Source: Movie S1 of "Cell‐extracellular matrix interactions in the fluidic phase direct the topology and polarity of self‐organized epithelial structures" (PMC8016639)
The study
The authors seed single MDCK (dog kidney epithelial) cells on a basement-membrane (BM, Matrigel) gel and vary the soluble ECM in the medium (none, 2% BM, or 20 µg/ml type I collagen), to test how it affects cell positioning and apicobasal polarity.

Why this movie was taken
It is one of a set of three long time-lapses, one per medium. This one is most likely the condition with no soluble ECM, as the main text numbers it; the supplement's list instead gives Movie 1 as the collagen condition, so the treatment is not certain. Red is H2B-mCherry (nuclei); green is gp135-GFP, an apical marker whose position relative to the nuclei is used to read polarity. Single panel, two-colour overlay; epifluorescence, with z-stacks (21 planes, 4.5 µm steps) projected into one plane. Interval 22 min; medium was changed every day. No clock or scale bar is printed.

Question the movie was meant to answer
How do the cells move, grow and arrange themselves over days in this medium, and where does gp135 lie relative to the nuclei over time?

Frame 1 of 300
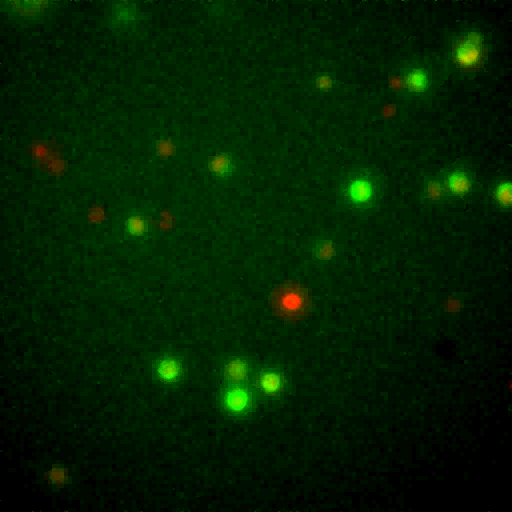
MDCK cells are kidney tubule epithelial cells that, once they contact one another and matrix, normally sort their surface into an apical domain, carrying gp135 (podocalyxin), and a basolateral domain, bound to neighbours through cadherins and to matrix through integrins. In other MDCK work, integrin signals from laminin or collagen tell cells which side is basal, and gp135 is moved away from matrix-facing membrane, either to a free surface or into an enclosed lumen. Here the cells sit on a basement-membrane gel that supplies matrix from below; the experiment asks whether soluble matrix in the medium, probably absent in this movie, changes how they gather and where they place the apical side.

At the start the cells have not built an epithelium. Some two dozen lie scattered, mostly single and rounded, with a few close neighbours that could be recent daughters or cells that settled together. In many, gp135 surrounds or overlaps the H2B-mCherry nucleus with no consistent side, as expected before polarity is set, though the flattened z-projection would hide a top-bottom bias. Reporter levels vary widely: some cells show almost only nuclear signal, so weak gp135 need not mean lost apical identity. One exceptionally bright nucleus may be a high expresser or condensed chromatin.

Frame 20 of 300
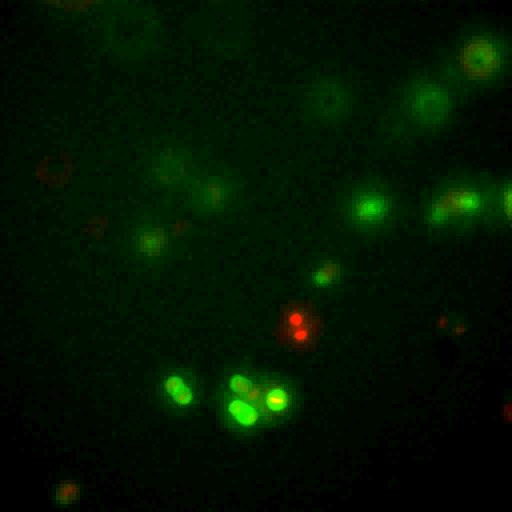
The cells have moved from settling to proliferating: over about 7 hours several singles become doublets whose daughters stay together, so multicellular groups are beginning by division rather than by gathering alone. The very bright nucleus resolves into two between about 3.7 and 4.8 hours, so it belonged to a live, strong H2B-mCherry expresser rather than a dying cell. Its daughters stay close while their axis swings round, probably by active rotation of the pair, as known in other MDCK cultures.

Within the small cluster, one cell aligned its chromosomes in a metaphase plate and then split; its neighbour now shows a similar plate, with gp135 all around it. Gp135 still envelops most bright daughters without clear concentration at their contact, so no polarity axis is evident. The hollow rings elsewhere are probably defocused cells, not lumens; their dimming therefore says little about gp135 loss.

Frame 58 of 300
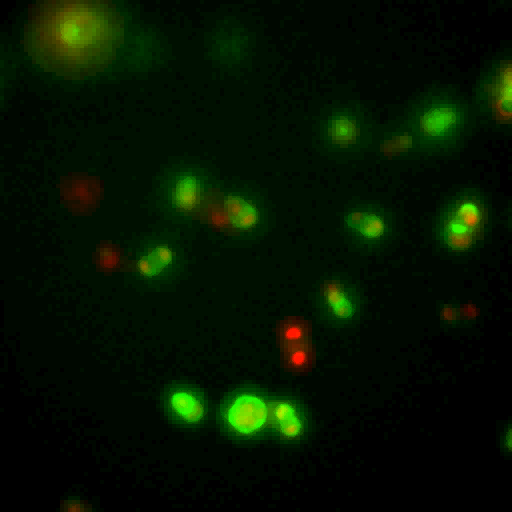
Over about 14 hours the cells have gone from loose doublets to a first compact aggregate, so groups now also grow by merging. The cell at metaphase in the cluster divided within about 45 minutes, and its daughters stayed together as a pair. The two neighbouring doublets drew together, lost their separate outlines by about 16 hours and rounded into a ball. The new pair docked onto them from about 11 to 16.5 hours as one continuous chain, then pulled away again by about 17 hours, just as the ball rounded up. Early contacts are therefore reversible. Cadherin adhesion and cortical tension probably drive the compaction, with little soluble matrix to compete if this is the matrix-free medium.

Gp135 is now strongest around the ball's outer edge, with nuclear signal inside: an early hint of apical-out polarity, though projection could exaggerate the rim. Other groups differ: one pair has gp135 between its nuclei, and in the group at the right it forms a band between nuclei plus an outer cap, so orientation is not yet uniform.

The strong H2B pair keeps changing axis without dividing again, supporting rotation. Several former rings now resolve as cells, confirming they were defocused.

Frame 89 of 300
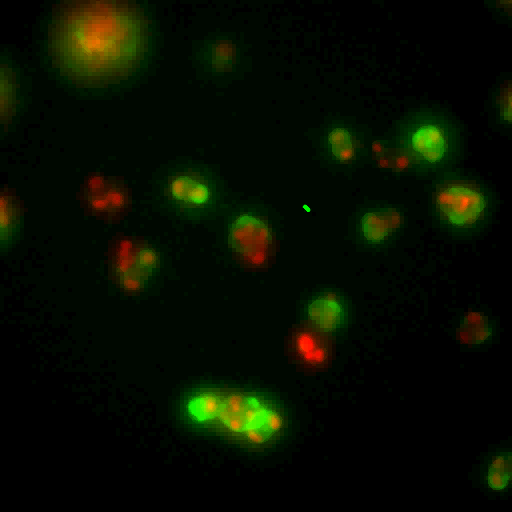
The cells are now growing by division and coalescence together, so clones with different reporter levels are being assembled into shared aggregates. The strong H2B pair has divided, showing at least three nuclei by about 23 hours. Its group then stretches into a chain, compacts again and comes up against a gp135-positive neighbour without mixing. The ball is joined by its two flanking doublets between about 26 and 29 hours, and gp135-poor cells have joined gp135-bright ones in the centre and at the left. Motility probably brings groups into contact and cadherin adhesion holds them.

Polarity remains mixed. In the group at the right, the earlier internal band has given way to gp135 around clustered nuclei, which fits apical-out. In the merged chain, however, gp135 is also strong between nuclei, with some nuclei at the outer edge, so the ball's apical-out hint did not persist uniformly. One-sided gp135 in mixed aggregates may simply mark the brighter clone. No clear lumen is evident.

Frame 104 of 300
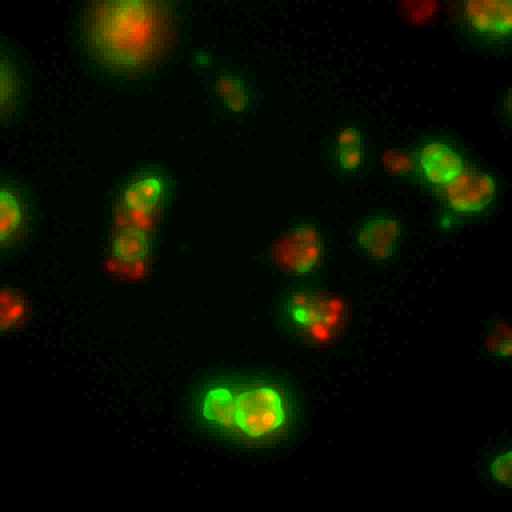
The aggregates are now rotating as units while they keep fusing. The central mixed aggregate shows it best: its gp135-bright cap travels clockwise around the nuclei, completing one turn in just under 4 hours and then continuing. Because the cap keeps its place beside the gp135-poor cells, this is probably coherent rotation driven by traction at the matrix, not apical membrane repeatedly relocating, and it supports the clone-marker reading of one-sided gp135.

Coalescence continues: the two gp135-positive groups at the right touch by about 33 hours but stay two-lobed, and the three groups at the left join into a chain by about 38 hours. The strong H2B group, earlier abutting its neighbour, now curves partly around it.

The lower chain has compacted into a ball and a smaller lobe. The ball again carries gp135 at its rim with nuclei inside, as do the right-hand pair, so apical-out is gaining support, although projection could still exaggerate rims. The bright gp135 spot beside the strong H2B nuclei belongs to the outer cap of the gp135-positive partner: it lies on the side away from those nuclei and has just swung counterclockwise from the partner's far end as the pair begins to turn. It therefore marks free surface, not an internal apical patch.

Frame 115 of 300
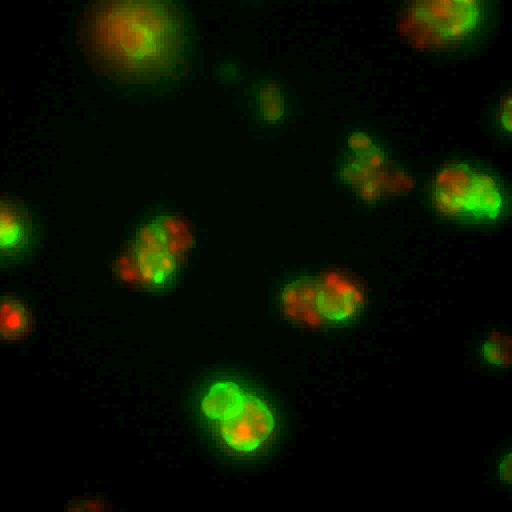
Coalescence dominates these 4 hours, and fusing aggregates bring their old outer surfaces together. The strong H2B nuclei and their gp135-positive partner first swing counterclockwise by nearly half a turn in under 2 hours, carrying the partner's outer gp135 cap round with them, so this bright spot was a rotating free surface. The central mixed aggregate and this group then touch by about 39.5 hours, compact within about another hour, and swing round as one body. The chain at the left rounds up about as fast before elongating again, and the right-hand pair loses its two-lobed outline. By about 42 hours, three small groups beside that pair have joined.

Clones stay in patches, with a gp135-positive lobe still distinct beside the strong H2B nuclei. Gp135 arcs now cross the interior of the central and left aggregates, perhaps former free surface trapped at the junction and not yet cleared, although overlap in projection could mimic this.

The lower ball and lobe pivot together, unmerged, each keeping a gp135 rim, which supports apical-out. Gp135 is anti-adhesive in other MDCK work (cited in PMC1796660), so such rims might slow fusion, yet the right-hand pair merged despite abundant gp135.

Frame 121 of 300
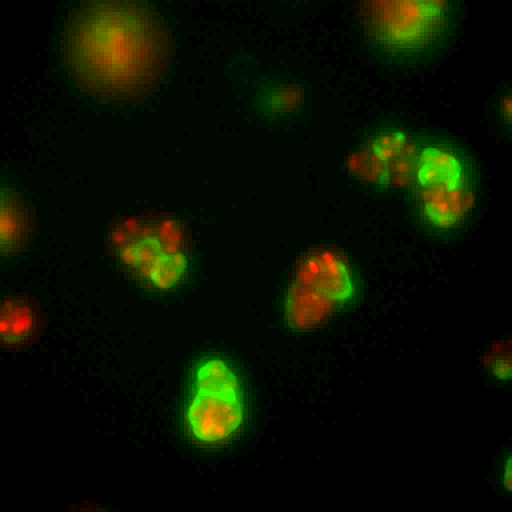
Each aggregate is turning under its own power while its junctions remodel. Over about 2.2 hours the right-hand aggregate swings its gp135-bright lobe counterclockwise by roughly a third of a turn, and the central one turns the same way, opposite to its earlier spin. The neighbouring three-group aggregate and the lower ball and lobe turn clockwise. Such independent directions argue against drift or fluid flow and favour cell-generated traction, probably on the underlying matrix.

Fusion is reversible in shape. The right-hand aggregate becomes two-lobed again and comes up against the three-group aggregate, while the left one compacts within an hour and then fans out, its gp135-poor cells now together on one side. The lower pair, previously unmerged, smooths its cleft into a pear shape.

A strong gp135 band persists at that junction, which fits trapped apical surface but could be overlap. The outer rim remains too, so apical-out still holds there. In the central aggregate, the gp135 arc now lies mainly along the outer edge, weakening the trapped-surface reading for that group.

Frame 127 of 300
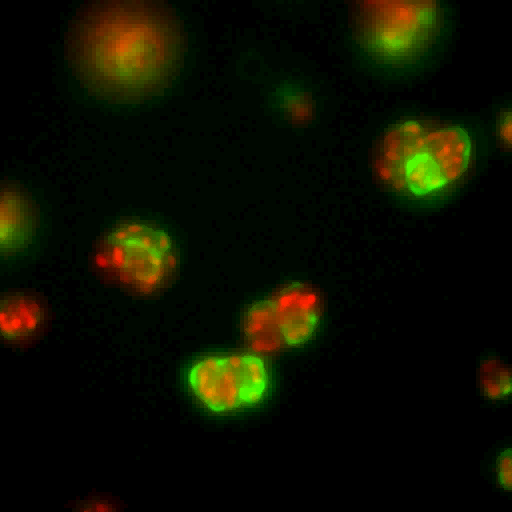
Adhesion is now drawing whole aggregates together, and contact is turning into compaction within about 2 hours. At the right, the abutting aggregates join through the gp135-bright lobe, line up as a chain by about 45 hours, then fold into one lobed body. This is a second fusion despite abundant gp135, so its anti-adhesive effect, if present here, does not prevent joining.

The lower pair turns clockwise by nearly a quarter turn and shortens. Its junctional gp135 band fades early in the turn while the outer rim persists and nuclei appear at the neck. That favours overlapping rims in projection over stable trapped apical surface, although clearance is possible, and it strengthens apical-out for this aggregate.

The central aggregate reverses to clockwise, becomes more two-lobed and moves up against the lower pair, probably by matrix traction. The left one rounds up while turning counterclockwise, but its gp135 arcs lie inside with nuclei outside them. Enclosure of the gp135-bright clone, overlap or an internal apical surface could each explain this.

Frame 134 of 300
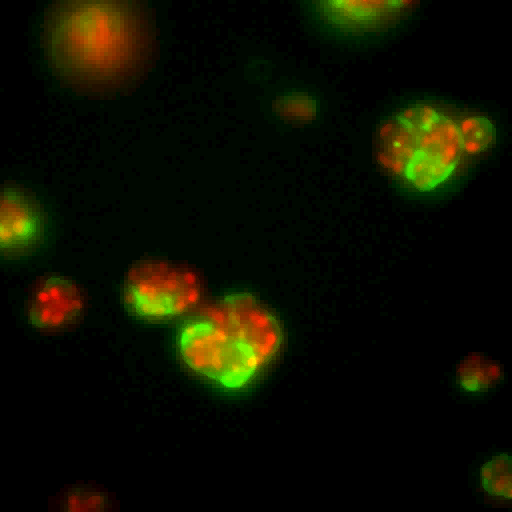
Adhesion has again turned contact into compaction: over about 2.6 hours the central aggregate and the gp135-rich lower pair widen their contact, close the cleft and become one broad body by about 48 hours. Gp135 stays strong along its outer edge, with a fainter rim over the strong H2B side, while the old boundary is now only partly marked. This fits apical-out with removal or reorientation of gp135 where surfaces meet, though overlap could hide it.

The left aggregate makes roughly half a counterclockwise turn while travelling to the new body's edge, so rotation and migration proceed together. Its gp135 moves with the cells and now lies on one side, favouring a clone patch over the internal apical surface considered earlier.

At the right, a small group comes up against the compacting aggregate. Both show focal gp135 spots among nuclei for at least 40 minutes, and the larger also holds short internal gp135 lines. These could be nascent lumens or apical vesicles; no cavity is resolved, so polarity remains mixed.

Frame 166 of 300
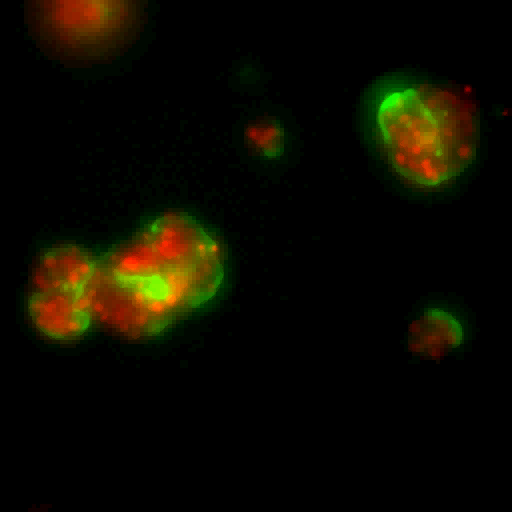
Fusion continues over about 12 hours and now seems to build a lasting internal gp135 domain. The left aggregate joins the central body by about 51 hours, with gp135 tracing the old boundary. By about 55 hours those lines have condensed into a compact patch flanked by nuclei, which persists for the next 6 hours while the outer rim also remains. Its persistence favours apical membrane trapped by fusion and gathered into a shared internal surface, perhaps a nascent lumen, but a patch on the top surface could project the same way.

Two small left-hand groups join by about 55 hours, swing together and come up against the large aggregate.

At the right, the small group is absorbed and the aggregate rounds up. Its gp135 cap shifts clockwise by only about a third of a turn, suggesting slower rotation than before. Compact H2B specks at and beyond its edge are probably shed dying cells. Its gp135 rim, and a one-sided outer crescent on the isolated lower group, still fit apical-out, so polarity remains mixed.

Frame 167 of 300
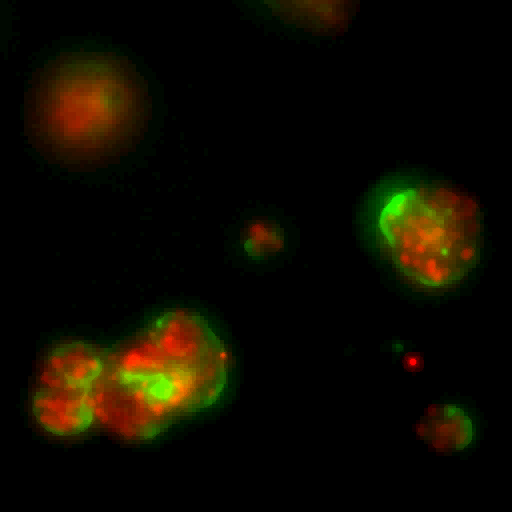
The aggregates stay firmly attached and keep their internal organisation. All of them shift together by nearly the same amount, so this is a stage or dish displacement, probably at a medium change, not migration. Their spacing is almost unchanged, which suggests adhesion to the gel.

In the large aggregate, the gp135 patch keeps its tail, its flanking nuclei and the separate outer rim. This stability fits a lasting shared apical domain, but cannot distinguish an enclosed lumen from a top-surface patch. The left-hand pair still abuts it without merging further.

The smallest central group has moved its gp135 lobe about a quarter turn clockwise around its nuclei, consistent with rapid rotation, though disturbance during handling is possible. The right-hand aggregate barely turns, supporting slower rotation.

The H2B specks outside the right-hand aggregate are gone and another lies free nearby. This supports shed dying cells or fragments, probably loose enough for fluid exchange to move them.

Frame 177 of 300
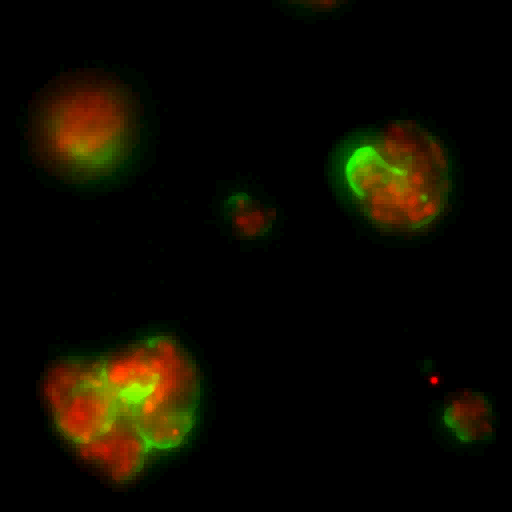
Fusion is drawing the left-hand pair into the large aggregate. Within about 2.6 hours its two lobes become one and the cleft with the larger body narrows, leaving gp135 along their boundary. The earlier gp135 patch loses most of its tail and becomes more compact among its flanking nuclei. It has now outlasted another fusion, which strengthens a lasting shared apical domain, though enclosure is still unproven. Gp135 also outlines the lower-right lobe and its cleft, so outer apical surface remains.

The right-hand aggregate migrates several nuclear diameters while barely rotating, so translation and rotation can uncouple. A nearby loose H2B speck hardly moves, which argues against stage drift. Its gp135 cap extends into a hook running inward from a notch beside gp135-poor cells, probably free apical surface folding between lobes. A focal gp135 spot keeps its place among nuclei throughout, making a stable microlumen or apical vesicle more plausible.

The lower group's gp135 crescent travels clockwise about half a turn, so this small group still rotates.

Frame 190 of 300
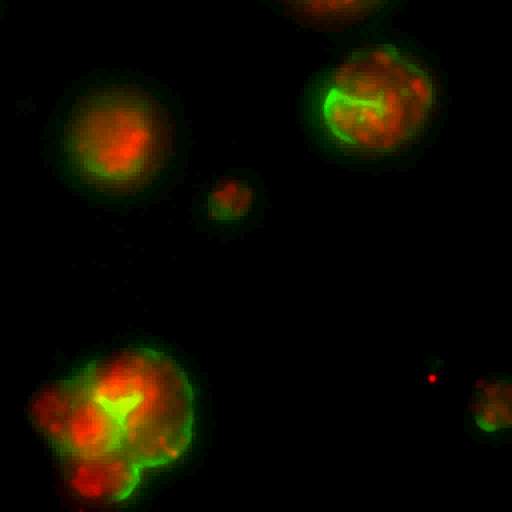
Fusion is now reshaping the large aggregate's apical domain rather than just gathering it. Over about 4.8 hours the left-hand pair packs in more closely, its boundary gp135 fades, and the compact patch becomes a three-armed figure with arms running between groups of nuclei. The arms are clear within about 2 hours and persist, which fits apical membranes from adjoining lobes joining into a slit-like lumen. They could equally line furrows still open to the medium; no hollow cavity is resolved. The lower lobe gains an outer gp135 crescent continuous with the cleft, so apical-out surface persists.

The right-hand aggregate keeps migrating while turning only modestly counterclockwise, bringing it closer to another aggregate. Its gp135 hook sharpens but stays anchored at the outer cap, with nuclei on both sides of the inward arm, strengthening the infolded-surface reading.

The smallest central group carries its gp135 side clockwise through roughly one turn in 4 hours, confirming active rotation without handling disturbance.

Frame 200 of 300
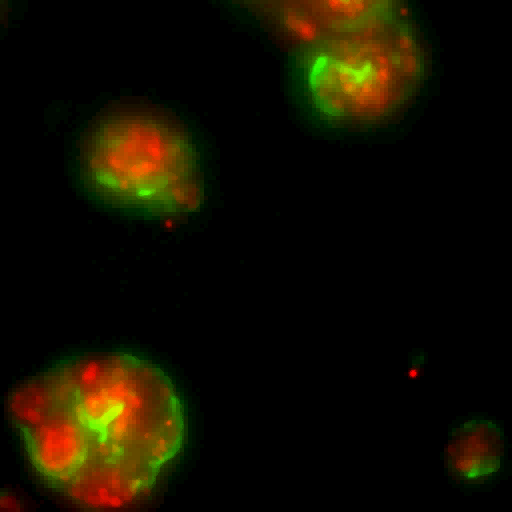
Contact is turning into fusion at three places, and the aggregates' approach to one another probably reflects traction on the gel. The smallest central group keeps rotating until it meets the left-hand aggregate at about 1.8 hours. Both move toward each other, then the small group flattens into a side lobe within another 2 hours. An H2B speck beside the join may be a shed dying cell.

The right-hand aggregate joins a larger neighbour. Its gp135 hook stays continuous until the last hour, then the inner arm appears as a branched patch among nuclei, apart from the outer cap. This could be an infolded apical surface pinching off into an internal lumen, but a focus change could hide the link.

In the large aggregate, the lower cleft largely closes within 2 hours, leaving small gp135 spots inside, as trapped apical surface would. The three-armed domain narrows but persists, and gp135 also lines the outer edge, so inner and outer apical domains probably coexist.

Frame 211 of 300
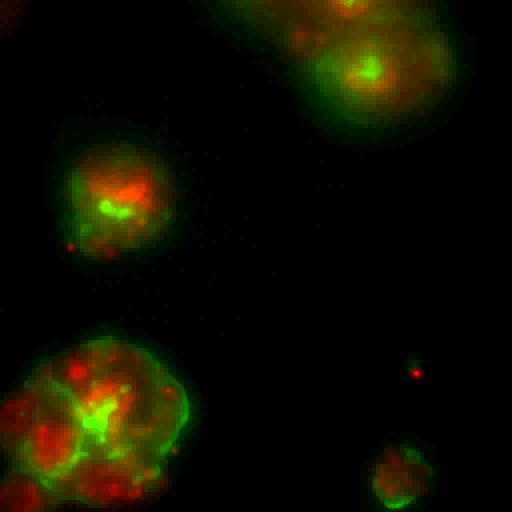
Apical membrane is gathering between cells inside the fused aggregates. In the left-hand aggregate, two separate gp135 spots near the edge give way within about 1.5 hours to a single bar beside the nuclei, which persists and condenses. The newly fused side lobe and the attached H2B speck sweep clockwise around the lower edge while the bar stays near the middle. An edge cap should have been carried round with them, so the bar is probably a nascent internal lumen, although a top-surface patch is possible.

The right-hand aggregate keeps a compact gp135 focus flanked by nuclei, supporting internalisation. Its outer cap fades, but nuclei blur too, so apical loss outside cannot be claimed.

In the large aggregate, gp135 thickens at the centre and extends along seams around the left lobes, as a neighbour comes into contact below. Its right outer rim persists, so polarity remains mixed.

The small lower group crawls more than its own diameter past a nearly stationary H2B speck while its crescent turns only modestly, so migration now outpaces rotation.

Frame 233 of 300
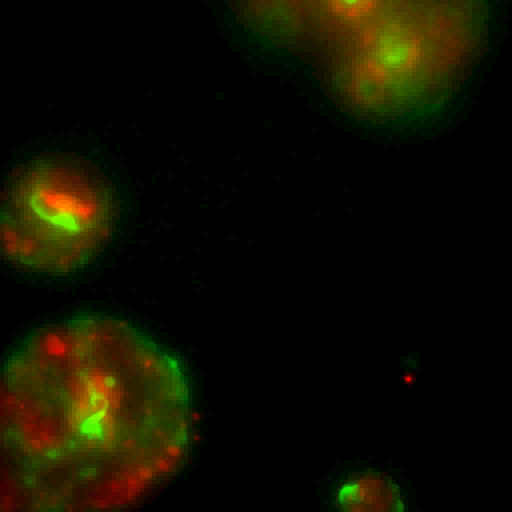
Over about 8 hours, internal apical surface is reorganising into fewer, sharper domains as the fused lobes finish merging. In the left-hand aggregate, the gp135 bar lengthens and, from about 6.6 hours, sends a thin arm that curves around a group of H2B-bright nuclei, which are separate from the strong H2B clone followed early on. It stays beside those nuclei and barely turns while the aggregate migrates, so rotation has slowed. This fits a slit-like lumen lengthening along cell contacts, though an open furrow remains possible.

The large aggregate rounds up. Its gp135 seams around the left lobes shorten by about 4 hours, then break into separate spots, as former free surface would if endocytosed or pinched into small lumens. The central domain narrows to a wedge with a wavy thread. The outer rim persists, so the aggregate is not simply inverting. A compact H2B-bright body near the rim facing the left-hand aggregate looks two-lobed for several hours without its parts separating, so it is probably two or more neighbouring nuclei or condensed chromatin. H2B specks outside the aggregate are probably shed dying cells.

In the upper aggregate, the gp135 focus persists and a small second one appears, ringed by nuclei but defocused. The small lower group keeps gp135 at its edge, still consistent with apical-out.

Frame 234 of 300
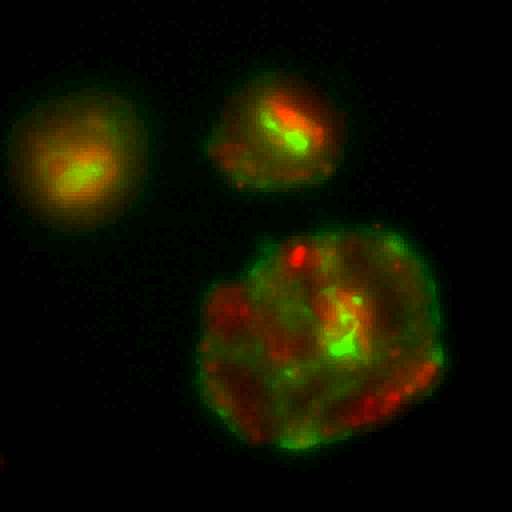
The aggregates keep their internal apical organisation through what is probably another medium change, about 25 hours after the displacement at 61 hours. The whole field shifts, carrying the upper-right aggregate and small lower group out of view, so their absence is not biological. The left-hand aggregate ends slightly nearer the notch side of the large one, perhaps by handling.

In the large aggregate, the gp135 wedge, wavy thread and neighbouring spot stay together among nuclei, a stable domain that fits an internal lumen without proving enclosure. Its newly visible far side has nuclei inside a patchy gp135 rim, an outer cap and a notch, so inner and outer apical domains coexist and fusion is incomplete. The two H2B specks beside it have gone, supporting loose debris.

The compact H2B-bright body near the notch is not a new event. It has sat at that rim for about 13 hours, far longer than metaphase lasts, and covers more area than one of the early strongly labelled nuclei, so it is probably a few H2B-bright nuclei packed together, although condensed chromatin remains possible. The left-hand gp135 arm now looks beaded, perhaps from narrowing or focus. A newly visible, defocused aggregate also has central gp135.

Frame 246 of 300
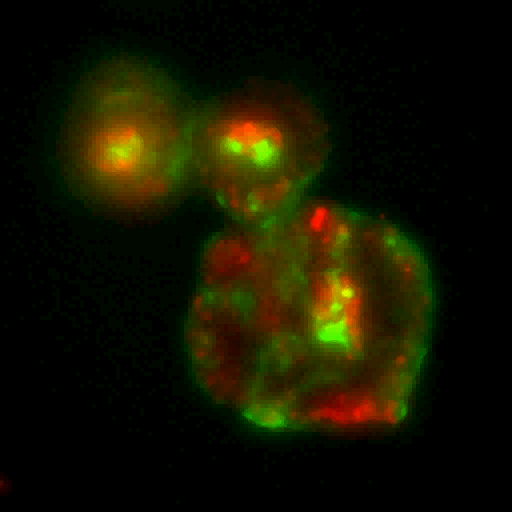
Whole-aggregate fusion resumes: over about 4.4 hours three bodies become a touching chain. The left-hand aggregate closes on the large one, joining its gp135-lined notch between about 3 and 3.7 hours. Its contact side narrows toward the notch, as adhesion under tension would do. The defocused neighbour moves in from the other side and touches by the end. Gp135 bands remain at both contacts, probably outer apical membrane not yet cleared.

The left-hand aggregate turns slightly counterclockwise, and its lumen-like gp135 domain turns with the H2B-bright nuclei beside it while condensing into two foci. Another gp135 spot passes from its contact edge to among nuclei, which may be apical surface being internalised or just overlap.

In the large aggregate, edge nuclei and caps sweep modestly clockwise around a central gp135 wedge that keeps its place, supporting an internal domain. The thread becomes less distinct. The H2B-bright body near the notch neither divides nor disperses and keeps its place at the rim, as it has for many hours, so it fits a stable cluster of bright nuclei, or condensed chromatin, rather than a mitosis.

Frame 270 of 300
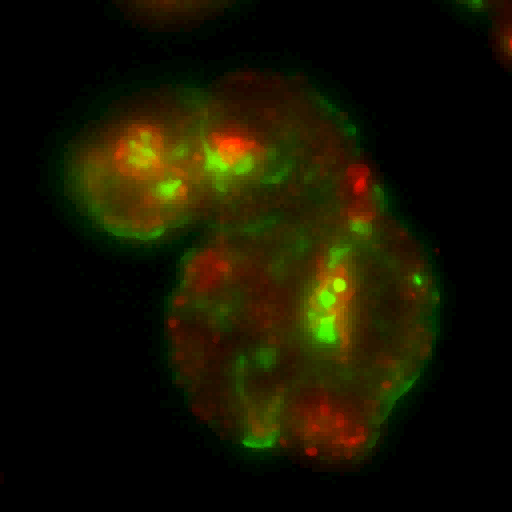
The aggregates now pass from contact to true fusion, and gp135 thins along part of the new interface. Over about 3 to 4.4 hours, the middle and large aggregates broaden their narrow neck into a wide junction, while gp135 sharpens into a continuous line there. After about 6 hours the line breaks up, leaving a faint segment by 8.8 hours, which fits outer apical membrane being endocytosed or redistributed as adhesion takes over, though tilt of the interface could dim it.

The left-hand neighbour comes into focus and shows two gp135 foci, one ringed by nuclei, the clearest lumen-like arrangement so far. In the middle aggregate, the two foci join into a bar that extends toward the left contact, perhaps recruiting trapped apical surface. The large aggregate's wedge resolves into a row of rounded spots, possibly small lumens or vacuoles, without moving around, so rotation is slow. Outer caps persist, so polarity remains mixed.

The H2B-bright body by the notch is drawn out along the rim as the neck broadens, from about 3 hours, and resolves into two or three compact pieces. Each is about as large as one early strongly labelled nucleus, so neighbouring bright nuclei pulled apart by the remodelling edge fit at least as well as fragmentation of a dying one.

